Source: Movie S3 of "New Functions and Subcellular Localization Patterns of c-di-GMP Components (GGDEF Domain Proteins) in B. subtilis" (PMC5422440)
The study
The authors examine the enzymes that make the second messenger c-di-GMP in Bacillus subtilis, and YdaK, a membrane protein that binds it. They combine gene deletion and overexpression with colony-biofilm tests and fluorescence microscopy of tagged proteins in living cells.

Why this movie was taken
It is part of a comparison of where the tagged proteins are and how they behave over time. Exponentially growing NCIB3610 cells make mV-YFP-DgcP: DgcP, a c-di-GMP synthetase with GAF and GGDEF domains, carrying monomeric Venus YFP at its N-terminus. The fusion is expressed from the amyE locus under a xylose-inducible promoter. Cells lie under a thin agarose pad. The single greyscale panel shows YFP fluorescence; brighter means more signal. Illumination at 515 nm is continuous, with one frame every 100 ms, played at 15 frames per second; 250 frames, so about 25 s if none were omitted. Scale bar 2 µm.

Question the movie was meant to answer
Where in the cell is the DgcP signal, and does its position change over time?

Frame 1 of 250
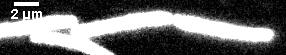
These are growing rods of *Bacillus subtilis*, each making DgcP fused to Venus YFP from a xylose-driven copy at amyE. DgcP's GGDEF domain joins two GTP molecules into c-di-GMP. Its GAF domain probably senses a ligand or helps the enzyme pair up, since GGDEF catalysis generally needs two domains face to face. The phosphodiesterase PdeH breaks the messenger down, and receptors such as DgrA, which restrains motility, read its level. DgcP is predicted to be soluble (PMC7064775), so it could diffuse through the cytosol or be held at a membrane, pole or cluster by partners. Ten frames per second should follow slow or anchored clusters. Free molecules probably move from a few tenths of a micrometre to a micrometre along the rod in one exposure, so they should blur into haze.

At the start, the fusion is abundant in every visible cell: the rods are filled to display saturation from pole to pole. Two lie end to end, with a notch at their junction, probably siblings still joined after division. Each segment is about 8 µm long, so further septa may be hidden inside. Saturation also hides whether DgcP is diffuse, membrane-bound or clustered. The dim gap between the crowded rods is space outside cells, not a DgcP-free compartment. Bleaching under continuous light may bring the internal pattern into range.

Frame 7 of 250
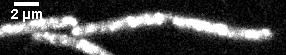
Light is destroying the Venus fluorophore far faster than the cell could be losing the protein. In about 0.6 s, the solid glare falls below saturation and breaks into uneven stretches, whereas proteolysis or dilution by growth takes minutes. DgcP is probably still there, increasingly dark.

The fusion now looks patchy along the rods. Most bright stretches span much of the cell's width rather than outlining its edges, which favours a largely cytosolic pool, although rods this thin hide a membrane layer poorly. Dim gaps in the overlapping rods change place between successive frames, so they cannot all be septa or fixed DgcP-free zones. Molecules may be redistributing within 100 ms, but a signal hovering near the display limit would flicker similarly, so stable clusters are not yet shown. The dim notch between the end-to-end siblings fits a completed division site, without a strong DgcP band. The outer sibling fades later, perhaps because it holds more fusion or receives less light.

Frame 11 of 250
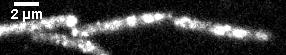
As bleaching leaves fewer emitting DgcP fusions, their positions fluctuate more visibly, and most bright patches do not stay put. Over 0.4 s, the outer sibling's free pole dims, flashes as a compact spot, then dims again. In the upper overlapping rod, a stretch just over 1 µm from the pole loses nearly half its signal for one frame and then refills. That swing is too large for display clipping alone, which weakens my earlier explanation.

A free fusion of roughly 90 kDa might move up to a micrometre along the rod in 100 ms. In other work, the mobile DgcP-Venus pool diffused at about 0.6 µm²/s, or roughly 0.3 µm per exposure along the rod (PMC7064775). Either would reshuffle neighbouring patches, but not carry molecules from one end of these rods to the other. Venus blinking could contribute, and identical molecules cannot be followed between frames.

Some regions are steadier: the upper rod's pole ends as a bright round spot, and the middle of the outer sibling keeps a changing patch. DgcP may bind briefly there, but anchoring is unproven. The sibling junction stays comparatively dim, so DgcP still shows no strong enrichment at the division site.

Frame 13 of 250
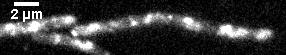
DgcP now looks like two populations, one that shifts from frame to frame and one that lingers briefly. In the inner sibling, three bright patches in the half nearest the junction become one continuous stretch, then break into smaller spots within 0.2 s, while a new patch appears near the opposite pole. That pole is several micrometres away, probably too far for most molecules to travel in this time, so different fusions may be emitting there. With few emitters left, free DgcP crossing part of the rod during an exposure would blur into such broad patches, though Venus blinking still competes.

A compact spot at the inner sibling's far pole stays through all three frames, as do patches in the lower rod and the outer sibling's middle. Brief binding or slow clusters would explain them, but 0.2 s cannot show stable anchoring. The upper rod's polar spot shrinks and shifts slightly, so it is less steady than I suggested. The sibling junction shows only a faint speck.

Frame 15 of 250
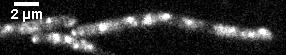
DgcP continues to look mixed: most of the fusion reshuffles within 0.2 s, but a minority stays put longer than free diffusion should allow. The strongest case is the compact spot at the inner sibling's far pole. It has now held its place, to roughly 0.1 µm, since about frame 11, while a mobile fusion would probably wander at least a third of a micrometre between exposures. Its dimming in the last frame fits bleaching or molecules leaving. Binding to something at the pole is the likely cause, though exchange of molecules at one site would look the same.

A patch near the inner sibling's middle and one in the lower rod also linger, so holding sites are probably not only polar. By contrast, the upper rod's polar spot collapses within one frame and stays faint, so that pole is not a steady anchor. The outer sibling's large patch survives one frame, then spreads into a dimmer stretch, as if a loose group dispersed. The sibling junction remains dim.

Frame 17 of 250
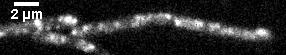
Exchange now dominates away from the poles, while DgcP signal lingers mainly at the cell ends. The patch near the inner sibling's middle dissolves into a dim haze within 0.1 s, and the lower rod's two patches fade and blur by the next frame, so I was too ready to call these holding sites. The inner sibling's far-pole spot, however, keeps its place for about 0.6 s in all, which strengthens the case for binding there. A spot at its other pole, beside the junction, also persists while dimming, and the outer sibling's free pole stays bright.

The upper rod's pole, faint before, flares and then widens. Bleaching cannot add signal, so fusions probably moved in or Venus left a dark state. Since a closed end also confines diffusing molecules, polar brightness alone does not prove an anchor. A bright spot appears on the outer sibling's side of the dim notch, so DgcP flanks the division site without forming a band across it.

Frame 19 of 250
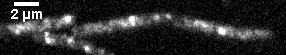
DgcP's slow fraction now shows up as compact spots along the cell bodies as well as at the poles, which corrects my view that lingering is mainly polar. As bleaching thins the emitters, the inner sibling briefly resolves into about half a dozen spots, and 0.1 s later most are gone and haze fills that half of the rod. A free fusion would smear during an exposure, so compact spots suggest molecules slowed by binding or clustering, probably for tenths of a second or less.

The inner sibling's far-pole spot falls to less than half its brightness over 0.2 s, leaving a faint remnant in the same place after about 0.8 s in all. Loss in steps rather than a move suggests that molecules left or bleached one after another at a fixed site. The outer sibling's free pole also fades, while a new spot near its middle lasts two frames. The upper rod's pole dims and then relights, fitting arrival or Venus blinking. The steadiest signal is the spot at the inner sibling's junction-side pole, which stays put for 0.2 s, while its counterpart across the notch disappears.

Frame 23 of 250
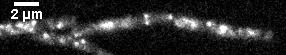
DgcP's slow fraction is now clearest in the outer sibling, where the spot near the middle lasts through the whole 0.4 s and stays within about 0.3 µm. Free fusion would probably have spread away, so several DgcP molecules are likely held at one site or moving together as a slow cluster. The spot swells, then shrinks, which fits molecules joining and leaving, or Venus blinking.

Elsewhere exchange is fast. The inner sibling's bright patch breaks up and new ones form elsewhere. The upper rod's polar spot spreads within 0.2 s, and its signal then gathers inward, leaving the pole dim. I called the inner sibling's junction-side spot the steadiest, but it is lost within 0.1 s, and a similar one appears nearby later.

Paired spots sit across the width of the lower rod for two frames and of the inner sibling for one. They could be DgcP at opposite membranes or a hidden septum, but this is too brief to decide.

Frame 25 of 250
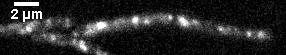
A long-lasting DgcP assembly now falls apart. The outer sibling's mid-cell spot, which had lasted about 0.5 s, drops almost to the level of the surrounding haze in one 100 ms step, leaving a small spot about 0.2 µm away for two frames. Gradual bleaching of many molecules should not remove so much so abruptly, so a loose group probably dispersed, although a few emitters bleaching or blinking together is possible. I would now call it a transient hold, not a durable cluster.

At the inner sibling's junction-side pole, signal returns and lasts all three frames, compact, then broader, then compact again. That suggests a site DgcP revisits, though a closed end also confines free molecules. A patch then brightens on the outer sibling's side, with a dark gap between them, so DgcP still flanks the finished division site.

The inner sibling's paired spots vanish within 0.1 s, which weakens the hidden-septum reading. A new nearby patch tightens into a compact spot, probably slowed molecules.

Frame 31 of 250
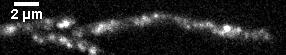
DgcP gathers again in the middle of the outer sibling, so that region seems to hold molecules repeatedly. A compact spot first rebuilds within about 0.1 µm of the remnant left by the earlier one, only 0.2 s after that one was lost. A frame later the bright core lies about half a micrometre farther from the junction, then stays within roughly 0.2 µm for the last 0.4 s while the material beside it changes shape. Free fusion would have smeared away, so a core is probably bound or clustered, with looser molecules exchanging around it. I was too quick to treat the earlier breakup as the end of holding there: refilling of a site, or Venus recovering at it, fits better. Mid-cell could hide a division site, but no band or notch shows it.

The inner sibling's junction-side tip is a second holding place: its spot stays brighter than most nearby signal for about 0.5 s while dimming, then is lost. Other DgcP stays mobile. The inner sibling's bright mid-cell patch disperses within 0.1 s, and the patch on the outer sibling's side of the junction shifts inward and weakens. The upper rod's pole nearly empties, then brightens strongly, which requires arrival or Venus recovery and again argues against steady polar anchoring.

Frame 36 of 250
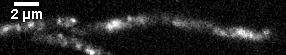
DgcP keeps pausing at sites along the cell bodies and letting go within about half a second, which fits brief binding better than permanent anchoring. The outer sibling's mid-cell core dims sharply in 0.1 s. Signal rebuilds within 0.2 µm of it 0.3 s after the start, then spreads and ends as a broad patch over 1 µm toward the free pole. Such fast rearrangement across mid-cell argues against a completed septum there.

The inner sibling's patch about 2 µm from the junction holds to roughly 0.2 µm for 0.4 s, sharpens, then gives way to haze. Two spots in the lower rod, one near its visible end, last equally long and vanish together in the final step. I dismissed holding in that rod too readily, although joint bleaching or blinking could end both.

At the junction, DgcP briefly fills the outer sibling's side up to a sharp edge beside a dark gap, as a closed division site would produce. The upper rod's polar patch disperses within 0.2 s.

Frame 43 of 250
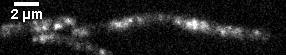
DgcP lingers mainly in the outer sibling this time, at a site about 1.5 µm from the junction, while most of the fusion elsewhere keeps reshuffling. A spot beside the junction gives way within 0.1 s to a patch farther in, which stays within about 0.4 µm for the remaining 0.5 s. The patch splits, rejoins and broadens, so it looks more like a loose group exchanging molecules than a rigid cluster.

Confinement could contribute. A dim gap recurs about 2.5 to 3 µm from the junction, bounding this patch on the far side. It may be a hidden septum, although haze reaches it in one frame. My argument against a septum at mid-cell does not exclude this off-centre site.

A compact spot farther along the outer sibling disperses in the final 0.1 s. In the crowded rods, bright spots and a patch in the lower rod flare for only one or two frames, consistent with brief pauses or Venus blinking.

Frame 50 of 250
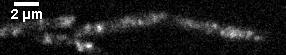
DgcP's slow holding passes from the outer sibling's junction-side site back toward mid-cell, so the site is probably a temporary stop. The patch 1.5 to 2 µm from the junction flattens into haze between 0.1 and 0.2 s, returns by 0.4 s, tightens to a compact spot, then is lost again within 0.1 s. Meanwhile a patch about 4 µm from the junction stays bright for the last 0.3 s but shifts and broadens toward the free pole, more like a loose, exchanging group than an anchored cluster.

Signal runs continuously across the dim gap for two frames, and the gap then reappears at positions differing by about 1 µm. A septum would not move, so my hidden-septum suggestion looks weak.

In the inner sibling, a spot about 2.5 µm from the junction comes and goes near the same place, fitting repeated brief binding or Venus blinking. Elsewhere, including the upper rod's pole, DgcP keeps reshuffling.

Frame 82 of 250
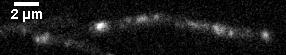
DgcP returns to preferred places more often than it stays in them. At the inner sibling's junction-side pole, a compact spot appears 0.5 s in, is absent at 1.1 and 1.6 s, then returns at 2.1 and 2.7 s within about 0.2 µm of the same place. Repeated brief binding is the likely cause, although Venus blinking on one bound molecule could look similar. The lower rod also keeps a patch within about 1 µm of its visible end throughout, though its shape changes.

By 2.7 s the inner sibling's far half is almost empty, yet a bright patch fills part of it 0.5 s later. Bleaching cannot add signal, so fusions moved in or Venus recovered. The emptied half ends sharply about 4 µm from the junction, hinting at a hidden septum. I leaned too much on continuous signal against septa: a closed septum is too thin to leave a reliable gap.

The outer sibling's free pole brightens over the last second, while the upper rod fades nearly to background.

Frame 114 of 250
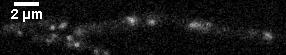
DgcP still switches between a mobile pool and brief stops over these 3.2 s. About halfway through, both siblings hold mostly dim haze, as expected if free fusions blur during an exposure. By 2.7 to 3.2 s, compact spots are back, so the slow state probably forms repeatedly from that pool, although Venus blinking still competes.

The outer sibling's free pole shows this best. Its spot stays for about 0.5 s, is lost for several frames, is back at 1.1 s, is nearly gone at 1.6 and 2.1 s, then returns again within about 0.3 µm. Repeated short binding is plausible, but a closed end also confines molecules. A patch 3.5 to 4 µm from the junction likewise recurs, but has gone by the end.

The inner sibling's bright patch broadens or is replaced about 1.5 µm nearer the junction within 0.5 s, lying across my suspected septum and weakening that idea. The upper rod relights near its pole, so its fading was not permanent loss, while the lower rod alternates between haze and several compact spots.

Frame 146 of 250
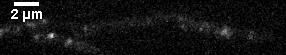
DgcP makes its longest stop inside a cell so far, in the lower rod, while the mobile pool dominates the inner sibling. About 3.4 µm from the lower rod's visible end, a compact spot appears 0.7 s in and keeps its place to little more than 0.1 µm for about 1.2 s, at two to four times the signal beside it, then is lost. Its brightness roughly doubles part-way and falls again, as if molecules joined and left a fixed site or Venus blinked there. In the outer sibling, the spot near the free pole recurs for about 1.1 s. Signal then favours a place about 6.2 µm from the junction, well short of that end, where it holds for about 0.8 s while changing between a spot and a patch. I gave that pole too much weight as a preferred site: holding seems possible at many places.

The inner sibling is mostly dim haze along its length, as expected of free fusion blurring during each exposure. A lone compact spot appears about 3 µm from the junction and another, 1 s later, about 1.6 µm away. Both lie within roughly 0.2 µm of the two earlier spots, so these places may be revisited, though chance or Venus blinking could do the same. The upper rod nearly empties, flares near its pole 0.5 s later, then fades. DgcP still forms no band at the junction.

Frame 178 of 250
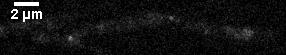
DgcP in the lower rod goes from a slow state to a mobile one and back. For most of the first second its body carries one to three compact spots at changing places, and then for about a second it shows mainly haze. Three compact spots then appear together; one, about 1.2 µm from the visible end, brightens from a weak patch already there and holds for about half a second. By the end a single spot remains elsewhere. Binding or loose clustering could gather haze into spots without new emitters, though Venus recovery would also work. A change of focus is a weaker explanation, because the inner sibling stays hazy as the spots appear. The remaining spot lies about 0.5 µm from its nearest predecessor, across the rod's width, so it may not be the same site.

In the outer sibling, signal returns to within about 0.3 µm of one place, just over 4 µm from the junction, at the start, 1.1 s and 2.7 s. I gave mid-cell too little weight: it recurs more than chance would easily explain, although looser signal between it and the free pole keeps changing. A faint spot on the inner sibling's tip, beside the junction, holds its place to about 0.1 µm for 0.6 s and recurs at the end, so the tip is a stopping place, but no division-site band forms.

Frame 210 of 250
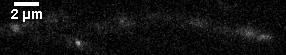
DgcP stops at the same places for half a second or more during the first second or so, then partly returns to haze. Compact spots appear in the siblings, including two either side of a dark gap near the junction. This rise against continuing bleaching fits slowing of molecules that had been blurred, although Venus recovery would also help.

On the inner sibling's side of the junction, signal sits on the tip for the first 0.4 s. A bright spot about 1 µm from the junction then holds for about 0.6 s at roughly four to six times the signal beside it, and is lost. Later spots lie 0.3 to 0.6 µm from the junction at 1.6 and 2.1 s before dispersing, more like successive stops than one anchor. No division-site band forms.

In the outer sibling, the mid-cell place about 4.1 µm from the junction holds a spot for about half a second, and signal also returns repeatedly about 2 µm short of the free end. It is nearly absent there at 2.7 s, then a bright patch fills that end. The lower rod's site about 1.2 µm from its visible end lights up for most of 1.2 s, with gaps of one frame that fit blinking or exchange. Near the end, a single spot in that rod gives way within 0.5 s to one about 3 µm away, probably different molecules emitting rather than one moving cluster.

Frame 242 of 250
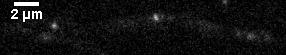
DgcP again alternates between haze and compact spots, but each cell does so on its own. At 0.5 s spots are mostly gone, at 1.6 to 2.1 s several are present in the siblings and the crowded rods, and at 2.7 s haze prevails. Followed through every exposure, however, spots in the two siblings do not rise and fall together, as a focus change affecting both would require. With so few emitters left, chance gathering and loss is enough to explain the moments when cells look alike.

The positions are stronger evidence for brief binding. The lower rod's spot is back within about 0.2 µm after 2.1 s, and one in the inner sibling reappears within about 0.3 µm after 1.1 s. The outer sibling again favours a place about 2 µm short of its free end, although Venus blinking on bound molecules remains possible. A spot outside the siblings stays put to within 0.1 µm for about the last 1.4 s, but its cell is not visible. It shows that an immobile emitter can stay visible for more than a second in this light, unless several fluorophores sit there, so the much shorter stops inside the cells need not end by bleaching. No junction band forms.

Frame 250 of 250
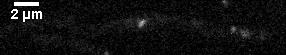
DgcP ends the movie as it has behaved throughout: mostly mobile, stopping at many places for fractions of a second. In the crowded rods, one compact spot stays within about 0.3 µm for roughly 0.3 s, then splits and fades. In the outer sibling, a spot nearly 5 µm from the junction shows in three of the last four exposures within about 0.2 µm, and is missing from the other, so molecules probably bound again or Venus blinked at one site. In the inner sibling, a bright spot a little over 4 µm from the junction is gone 0.1 s later, when another lies nearly 2 µm away, so these are probably different emitters. Its tip beside the junction also carries a faint spot early in this stretch, without a junction band.

The siblings gain spots late while the crowded rods dim, so cells differ rather than switching together. The movie supports a mobile DgcP pool with transient stops, but does not show what it binds or whether c-di-GMP is made there. In other work, DgcP-Venus stops mainly next to the membrane, and does so less without the receptor DgrA, which it also binds in vitro (PMC7064775), so DgrA is a likely partner here.

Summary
DgcP joins two GTP molecules into c-di-GMP, which PdeH degrades and receptors such as DgrA read; the movie shows only where the enzyme is, not its activity. At 0 s, xylose-driven fusion saturates the rods from pole to pole. Within about 1.6 s, bleaching, far faster than proteolysis or dilution by growth, reveals haze and patches along whole cells. From roughly 1 to 5 s, most DgcP redistributes between 100 ms exposures, while some signal stays compact for 0.2 to 0.8 s, as at the inner sibling's far pole and the outer sibling's mid-cell. The mid-cell group largely vanished in one frame but was rebuilt there 0.2 s later. From about 5 to 25 s, sparse emitters alternate between haze and spots; the longest hold inside a cell, in the lower rod, lasted about 1.2 s (frames 121 to 133). Between about 9 and 17% of spots keep their place for at least 0.1 s by chance when exposures are shuffled, against 17 to 26% in the real order, so the stops are real but mostly brief. The likeliest system is a mobile pool with brief binding or loose clustering, though Venus blinking could mimic part of this.

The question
Largely answered for this cell group. DgcP signal occurs along the whole cell, and its position changes over time. Frame 17 shows it spread through the rods with brighter patches, frames 36 and 114 show different distributions, and frame 250 shows few remaining spots. Frames 11 to 25 best show rapid exchange beside short pauses. No durable polar anchor or division-site band appears. In the companion movies, spots of the membrane proteins DgcK and YdaK keep their place more often (about 35 to 41% for at least 0.1 s), as expected if DgcP is held less. Rods this thin do not separate cytosol from the inner membrane face, but other work places DgcP-Venus stops next to the membrane and finds about 65% of molecules slow at native level, near 25 copies per cell (PMC7064775). Overexpression here may therefore swamp the binding sites, and bleaching and blinking leave the true bound fraction unknown.

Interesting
First, some places are preferred for the whole movie. In the outer sibling, signal favours sites about 2, 4.1 and 6.2 µm from the junction, and in the lower rod about 1.2 and 3.5 µm from its visible end. The pattern before and after about 15 s agrees better than for any shifted alignment, but the inner sibling and the upper rod show no such agreement. Sites about 2 µm apart could be binding clusters, spaces between nucleoids, or the middles of compartments closed by hidden septa. Confidence is moderate for the recurrence and low for the cause. DNA and membrane dyes in the same cells would test this.

Second, the outer sibling's mid-cell group lost most of its signal in one 100 ms step near frame 24 and regained it near frame 26. A loose assembly may disperse and refill at one site, or a few emitters may blink together; confidence is low. The known partner DgrA, which lengthens DgcP's stops in other work (PMC7064775), is a candidate for the holding. Repeating the movie without DgrA, at native expression and with a less blinking dye, would help.

Third, the siblings' dim junction lacks a DgcP band, yet a compact spot recurs on the inner sibling's tip beside it, for 0.5 to 0.8 s at a time (frames 23 to 30, 67 to 72 and 166 to 183, with gaps). DgcP may stop at a new pole without being recruited across the finished division site, although a tapered tip also confines molecules. Confidence is moderate for this one junction; earlier stages of division are untested. Imaging DgcP with FtsZ and a membrane dye through division would test this.

